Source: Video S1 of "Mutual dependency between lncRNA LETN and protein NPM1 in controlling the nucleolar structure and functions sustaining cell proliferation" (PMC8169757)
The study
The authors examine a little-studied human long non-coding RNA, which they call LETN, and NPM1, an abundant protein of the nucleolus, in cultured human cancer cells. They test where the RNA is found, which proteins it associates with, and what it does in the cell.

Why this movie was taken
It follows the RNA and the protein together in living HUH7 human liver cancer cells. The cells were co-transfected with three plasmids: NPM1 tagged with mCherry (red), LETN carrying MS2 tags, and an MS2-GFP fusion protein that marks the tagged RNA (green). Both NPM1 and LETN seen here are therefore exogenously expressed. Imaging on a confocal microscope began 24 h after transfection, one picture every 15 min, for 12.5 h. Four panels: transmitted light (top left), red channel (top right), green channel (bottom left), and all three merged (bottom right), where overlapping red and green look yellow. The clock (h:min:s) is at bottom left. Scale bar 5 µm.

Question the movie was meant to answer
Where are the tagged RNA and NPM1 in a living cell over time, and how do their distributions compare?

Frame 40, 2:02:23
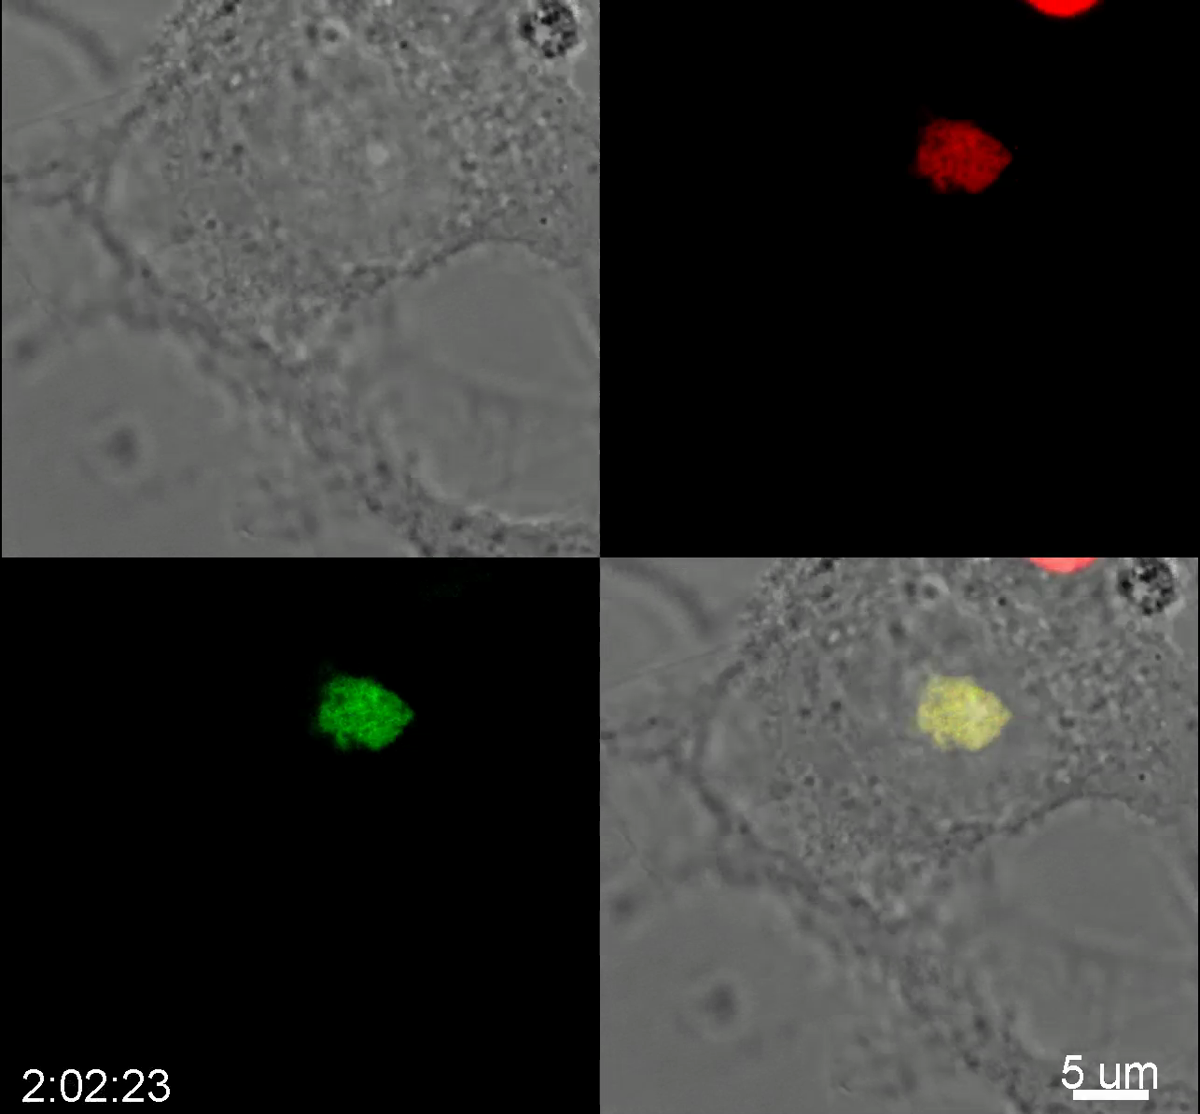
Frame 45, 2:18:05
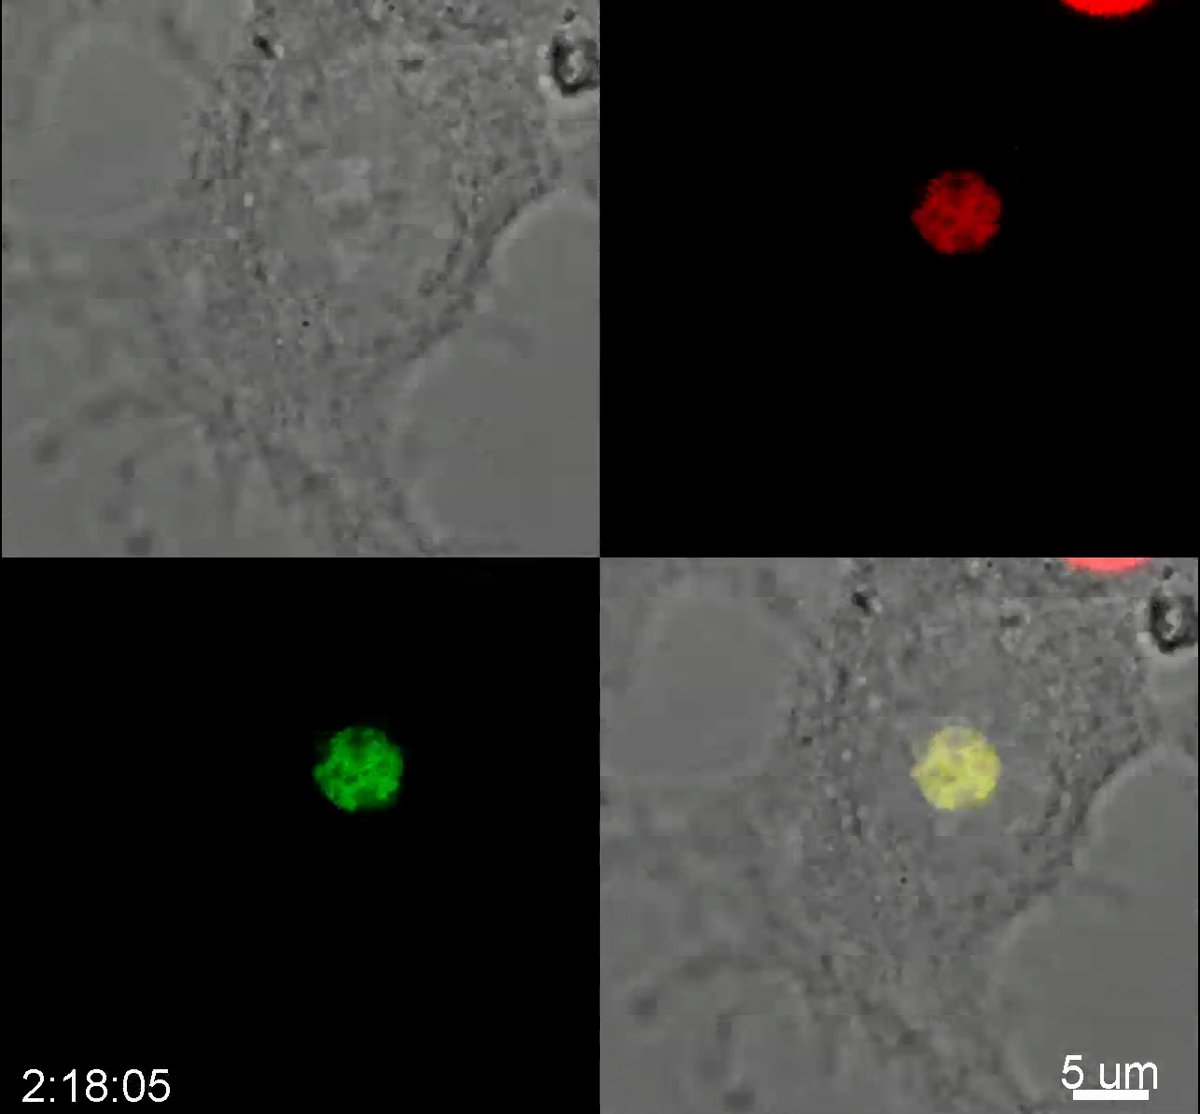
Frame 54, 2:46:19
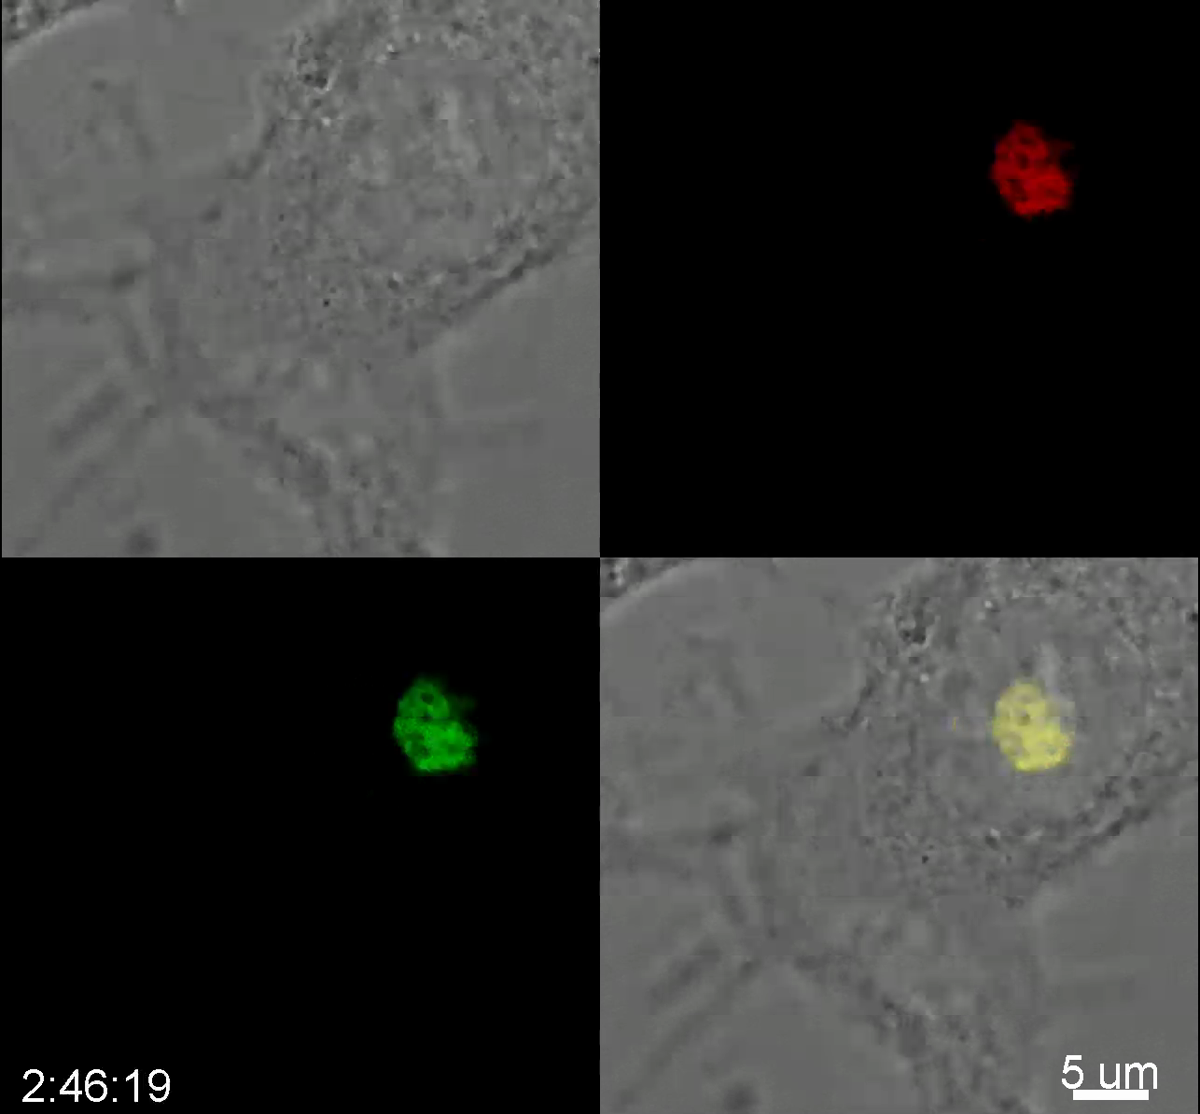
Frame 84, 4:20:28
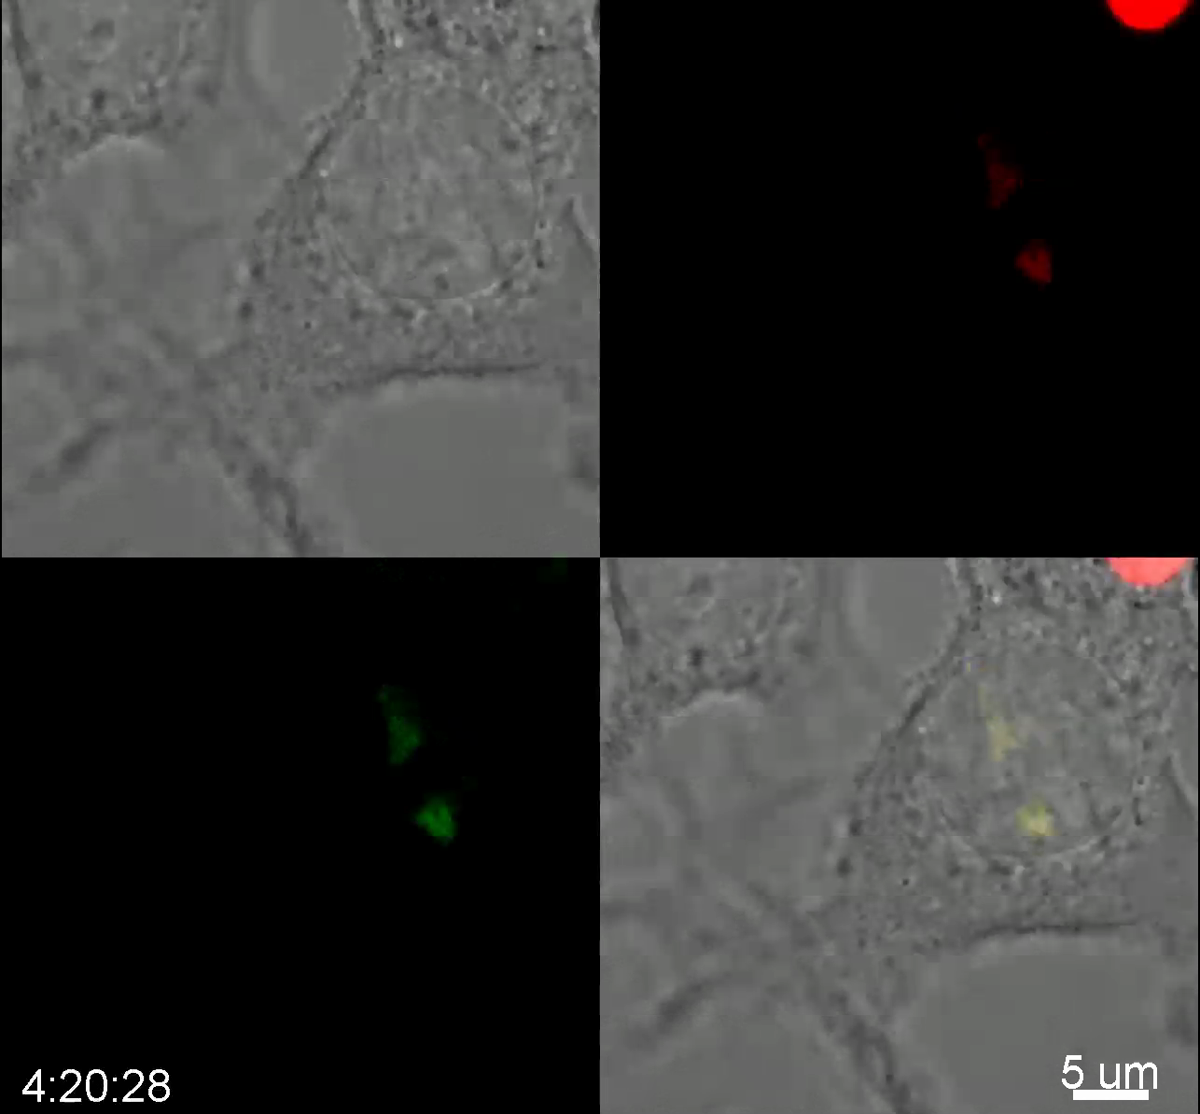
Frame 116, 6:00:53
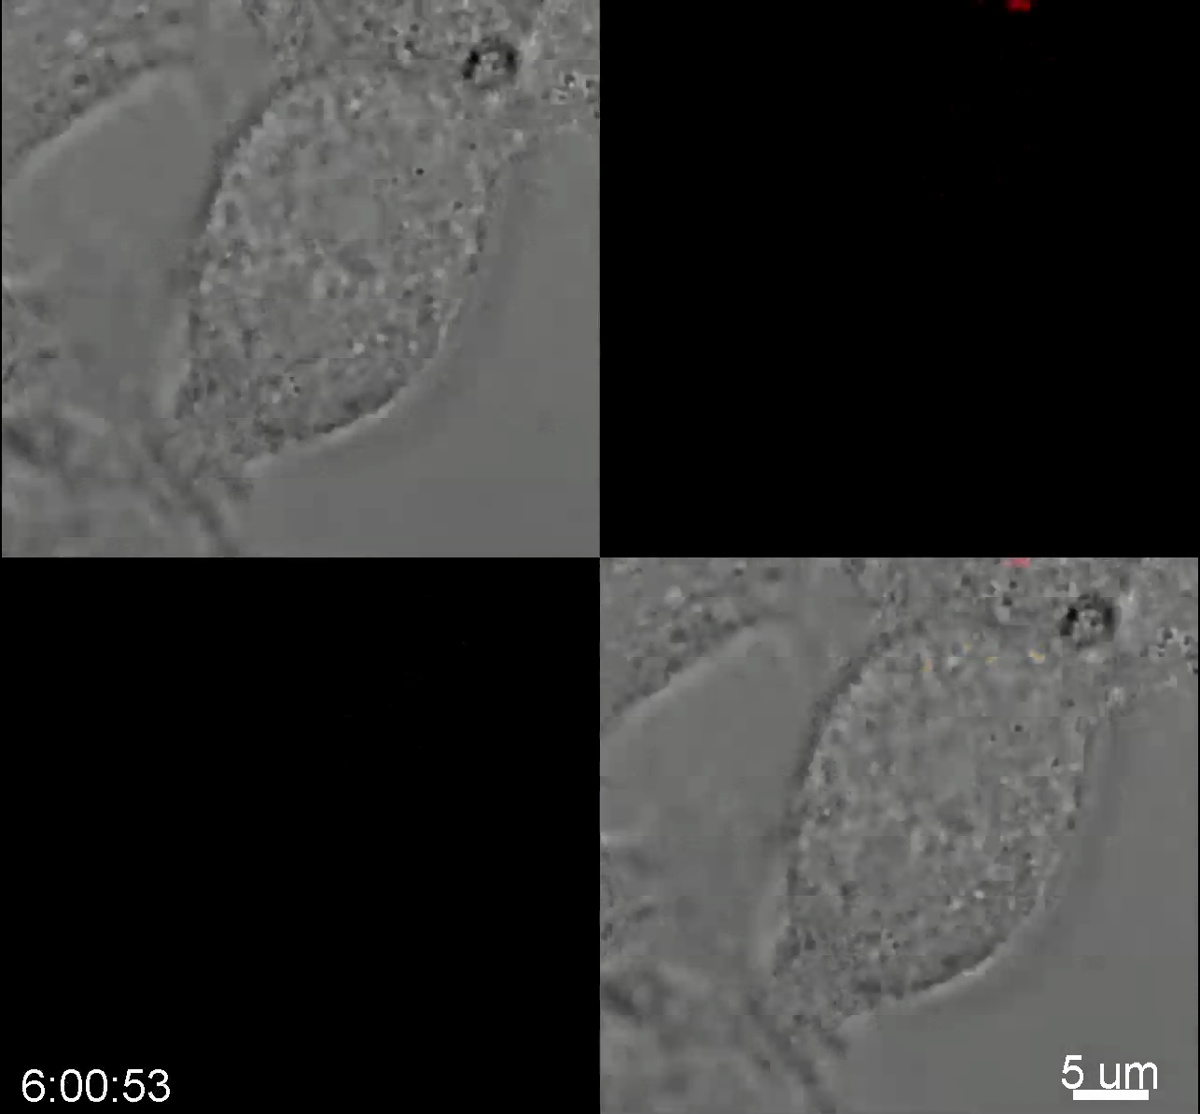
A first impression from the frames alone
The single nucleolus separates into about four bodies before NPM1 and LETN disperse, close to the number each daughter rebuilds. Seen: one mass becomes tailed, then branched (3:33), recovers in part (3:55-4:58), then appears as several bodies (5:20) and about four well-separated bodies (5:42). Both molecules are lost by 6:00. Each daughter later shows about four or five larger bodies. Established: nucleoli form around rDNA clusters, which can share one nucleolus, and chromatin condenses before the envelope breaks down. Inference: condensing chromosomes may pull the rDNA clusters apart, undoing earlier coalescence while the condensate still exists. Dissolution would then come after mechanical separation. The similar number could be chance, and depth is unknown.

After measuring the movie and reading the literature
Nucleolar material looks scattered just before mitosis
In one optical slice of one dividing liver cancer cell, a single labelled nucleolar mass gives way to two to four separate bodies in the last four pictures (about 45 minutes) before the signal vanishes, but without depth or a DNA label it cannot be told whether one nucleolus really broke into four.

A human nucleolus often contains ribosomal DNA from several chromosomes. Before mitosis these chromosomes condense and most nucleolar protein disperses. The first reader proposed that this movie catches a mechanical step: one nucleolus pulled into about four bodies before dispersal, a number each daughter rebuilds.

What would decide this cannot be run here: there is no depth, no DNA or UBF label, and only one other dividing cell. That cell, in movie S5, does not show the splitting. Its mother starts with about three large bodies; at the last exposure before loss they are dim, within a nucleoplasmic haze, but still discrete. So splitting is seen in one of two dividing cells, and chromosome pulling is untested.

What is seen is narrower. The movie holds 51 distinct exposures. Through exposure 92 the slice usually shows one irregular mass; 68 and 83 are exceptions. The next four exposures show two to three, two to three, three to four, and two bodies, then the signal is gone. Four is one exposure of four. Both labels agree, and the spread doubles from 1.5 to over 3 um. Several bodies before dispersal are therefore real in this slice of this cell.

Whether there was one body to begin with is doubtful. At 4:20 the main mass dimmed, a red object appeared at the image edge, and a second body appeared near the nuclear rim, about 6 um away, matched by a spot in transmitted light; all were different 15 min before and after. A change of plane exposing an existing body is the simplest reading, but it rests on one exposure, and the red object also appears at 35-45 with only one body. In interphase movie S2, in-plane counts swing from five to two and back without division. Against pure drift, rim contrast is comparable at 73 and 88, with one body, and at 97 and 102, with several. In-plane green had also fallen fourfold before the bodies appeared, which I cannot explain. I favour real prophase spreading of material already lobed or multiple, exaggerated by single-plane sampling.

The number match is weak: daughters pass from four or five bodies to two or three within hours, and PMC2475583 cites work showing nucleolar number is not heritable through mitosis.

The source paper prints the branched (3:30) and multi-body (5:15) stages and describes dissociation before division. Only the measured sequence in one cell is added. Z-stacks every 2-3 min with H2B and UBF labels would decide it.

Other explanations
(1) Genuine separation of a single 3D nucleolus by condensing NOR chromosomes. For: doubled spread, outward position, comparable rim contrast, signal lost only afterwards. Against: second body at 83; two rather than four at 111; S5's mother did not split (0 of 1); no chromatin marker. Real separation by any cause about 0.25; caused by chromosome pulling about 0.1, untested.
(2) Pure focus drift or nuclear rotation, no 3D change. For: 83; S2 count swings. Against: four consecutive multi-body exposures, comparable rim contrast. About 0.13.
(3) Segmentation or display artefact. Against: both channels agree and 107 gives 3-4 at all thresholds. About 0.02.
(4) Body number passed to daughters (an add-on to the above). For: four at 107 and about four per daughter early on. Against: one exposure, one cell; daughter counts change with time; prior work cited as showing nucleolar number is not heritable through mitosis. About 0.03; chance suffices.
(5) Overexpression or transfection stress altering nucleolar shape (can accompany 1 or the mixed account): not tested, no untransfected live movie.

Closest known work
NEAREST, opened: PMC8169757 (source). Same cell, prints the branched and multi-body stages and calls it dissociation before division. Left as new: only the measured sequence (one to 2-4 in-plane bodies, spread 1.5 to 3-4 um, n = 1 cell) and the untested chromosome-pulling idea.
PMC2475583 (opened): UBF-GFP NORs through mitosis in HeLa; cites earlier work that nucleolar number is not heritable through mitosis; daughters get equal competent NORs in about a quarter of telophases. Bears against count matching; different cells and marker.
PMC8823707 (opened): DT40 prophase; processing factors and NPM1 leave chromatin early, long before visible nucleolar shape change. Same stage; separation into bodies not found in passages read.
PMC8015717 (opened): nucleoli form around individual NORs after anaphase and coalesce, territories tethered to chromosomes. Makes separation plausible; prophase separation not found there.
PMC13726607 (opened): multivalent nucleoli depend on p-arm association; not about prophase splitting.
PMC13144362 (opened): Ki-67 and chromatin keep HeLa nucleoli irregular, so an irregular outline alone need not mean mitotic splitting.
PMC5705821 (opened): states the disassembly and coalescence cycle. PMC6942050 (opened): no match to my terms.
PMC12841278 (abstract only): reversible nucleolar splitting in yeast meiotic prophase.
Not read: Leung et al. 2004 and Kalmarova et al. 2008 (Physiol. Res.), known here only as cited in PMC2475583; either may already describe prophase separation.

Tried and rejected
Five-threshold counts in both channels: 107 robust, neighbours differ. Focus proxies: overall transmitted-light sharpness was uninformative; the red edge object fits a plane change at 83 but is also present at 35-45 with one body and absent at 68 when green drops, so it is a weak proxy; rim contrast argues against pure defocus. The first red-object count (top 25 rows) was superseded by a check. Whole-panel rim means in a check are contaminated by the clock text and were ignored, as were the fits at 107 and 111. Counts in S2-S5 are whole-field; S2 served as interphase null and S5 was read by eye. The early fall of in-plane green (1,327k to 312k) was not resolved; recovery in daughters (984k at 183) makes bleaching alone unlikely but new synthesis could contribute. All ten searches used; Leung 2004 itself did not appear.

